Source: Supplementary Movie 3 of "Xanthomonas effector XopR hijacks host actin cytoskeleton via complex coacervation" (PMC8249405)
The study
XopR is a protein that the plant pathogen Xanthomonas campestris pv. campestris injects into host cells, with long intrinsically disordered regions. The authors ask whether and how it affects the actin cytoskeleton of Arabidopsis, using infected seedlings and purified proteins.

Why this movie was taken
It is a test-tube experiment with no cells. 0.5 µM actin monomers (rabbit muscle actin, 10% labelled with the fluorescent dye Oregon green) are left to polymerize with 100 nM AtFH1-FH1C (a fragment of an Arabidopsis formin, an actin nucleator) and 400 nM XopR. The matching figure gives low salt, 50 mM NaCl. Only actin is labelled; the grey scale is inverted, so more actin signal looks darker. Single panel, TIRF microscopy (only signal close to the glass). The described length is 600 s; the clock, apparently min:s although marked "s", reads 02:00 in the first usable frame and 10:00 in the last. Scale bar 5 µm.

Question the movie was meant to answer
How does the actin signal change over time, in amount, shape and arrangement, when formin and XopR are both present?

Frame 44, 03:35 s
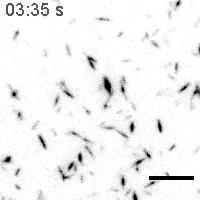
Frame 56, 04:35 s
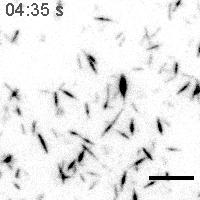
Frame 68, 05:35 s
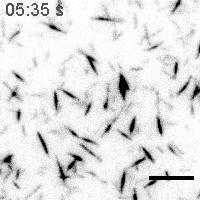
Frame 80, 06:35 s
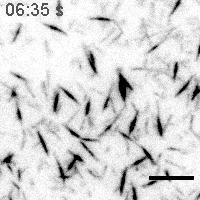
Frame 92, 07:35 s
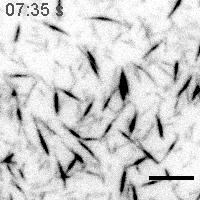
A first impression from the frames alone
Dense rods nearly stop lengthening while actin near the glass keeps accumulating. Seen: the lower-left rod's lower tip advances by several tenths of a micrometre between about 03:05 and 04:30, then stays almost in place until 08:35. Many other dense cores change little in the second half, while faint filaments multiply. Known: the notes' rate for free barbed ends at this actin concentration, roughly 0.7 µm/min, would give several micrometres over these minutes if monomer stayed available. Inference: ends inside bundles may be capped by formin or hindered by XopR crosslinks, or monomer may run low while finished polymer is still captured. The short-term agreement with free growth in the notes hides this long-term shortfall.

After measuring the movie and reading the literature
Actin rods lengthen more slowly, most don't stop
In one test-tube movie, 15 of 17 dense actin rods that could be measured in both halves lengthened more slowly in the second half, but most did not stop; the cause of the slowing is untested.

What causes the slowing is not tested here. One colour, no bulk measurement and no trackable free filaments mean that falling monomer, hindered ends and tactoid shape cannot be separated. My one internal test, clock time against rod age, was undecided.

When XopR, formin and 0.5 µM actin are mixed, dense tapered rods form. The first reader thought they nearly stop lengthening after about 04:30 while faint actin accumulates.

In the lower-left rod the lower tip does almost halt, from 1.11 µm at 04:30 to 1.44 µm by 07:30 and unchanged to 08:35. The upper tip goes on at about 0.15 µm/min, and the rod grows from 2.0 to 3.2 µm between minutes 4-5 and 9-10. The early spurt is largely one event: at frames 51-55 the rod swings through a right angle and returns about 0.5 µm longer and 45% brighter. Capture of another piece or settling flat are both possible.

Among 17 hand-chosen rods, 15 slowed; the median fell from 0.26 to 0.12 µm/min. Fourteen of 18 still lengthen late, and 9 of 17 gain more than the 0.3 µm that brightening could fake; the other eight may have stopped. BIG sped up and C did not slow. The claim is therefore slowing in most of these rods, not a general near-stop.

Abrupt lengthenings occur in 16 of 18 rods, 37 against 9 abrupt shortenings; after subtracting that false rate they make about 37% of total gain. Two rods were seen to arrive almost complete, at frames 44 and 93. A census found only one unmistakable case, so how much of the signal rise is arrival is unknown.

I favour falling monomer at only 45%. Barbed-end growth would drop from 0.71 to 0.15 µm/min between 0.5 and 0.2 µM free actin, a related seed count flattens near 9 min, and a reviewer suspected limiting G-actin there. Against it, the signal rate was as high in minute 7 as in minute 5, after rods had already slowed. Rods were also slow early, which suits hindered ends or staggered tips.

The paper shows this field in Fig. 5h and calls the rods tactoids, without growth kinetics. Its bulk rates in Fig. 3i use other conditions. Bundles enlarging by capture are known for fascin. What remains new is a measured slowing and jump share in one movie: modest interest.

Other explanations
1. Ends in bundles capped or hindered by formin or XopR (about 25%). For: median lengthening of both ends together is only 0.30 µm/min at 4-5.5 min and 0.13-0.38 in 6 rods before about 4 min, below one free end at 0.71; rods slowed before the signal rate fell. Against: most rods still lengthen late; tips average staggered ends; low salt or the real monomer level could lower the rate. No end is identified.

2. Tactoid shape and short filaments: captured pieces slide in and gain goes to mass rather than length (about 25%). For: tapered rods, jumps in 16 of 18 rods, widening in some (LL 0.44 to 0.61, P 0.68 to 1.06 µm). Against: several rods do not widen (H, M, O); width is near the resolution limit and clipped, so mass cannot be followed.

3. Display or threshold artefact (about 5%). Clipping fakes lengthening, not slowing, but taper hidden in rising background could conceal late growth.

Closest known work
Nearest opened: PMC9479110 (passages). Fascin makes discrete bundles from short filaments; bundles take in more filaments, the bundled fraction plateaus, and added monomer lets bundles elongate. Same: bundles enlarge by capture as well as polymerization. Differs: fascin, preformed filaments, no XopR.

PMC4375888 (passages): side-binding filamin and alpha-actinin lower barbed-end k_on only to about 8 from 10-11.6 per µM per s. Same idea (crosslinkers slow ends). Differs: single filaments; too small alone to give this shortfall.

PMC8249405 (source, opened): same experiment, tactoids named, no growth kinetics.

Weirich et al. PNAS 2017 (filamin liquid bundles): not opened; the id I tried from memory was not in the open collection. Known here only through the source and review file.

Left as new: the measured slowing and jump share for XopR-formin tactoids, in one movie.

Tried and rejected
- First automatic tracking used wrong seed coordinates; discarded, redone with overlay check.
- Faint filaments as a free-growth control: failed, they leave the TIRF zone or swing between frames.
- Clock versus age regression: undecided. Young and old rods at the same clock gave 0.26 v 0.44 (n=8, 3 windows), 0.14 v 0.26 (5, 11), 0.28 v 0.21 (2, 15), 0.70 v 0.11 (1, 35); the numbers are too few and the order changes.
- Separate tip slopes for all rods: early growth clearly one-sided in some (A, I, O) and even in others (LL, F, G); late values for LL, J and N are spoiled by re-orientation or shifts, so not used.
- Landing census: 5 candidates, 1 unmistakable, missed BIG; too weak to support a general landing claim.
- Total signal as polymer mass, and mass per rod late: rejected because of arrivals and clipping.
- Monomer exhausted by 04:30: not supported.

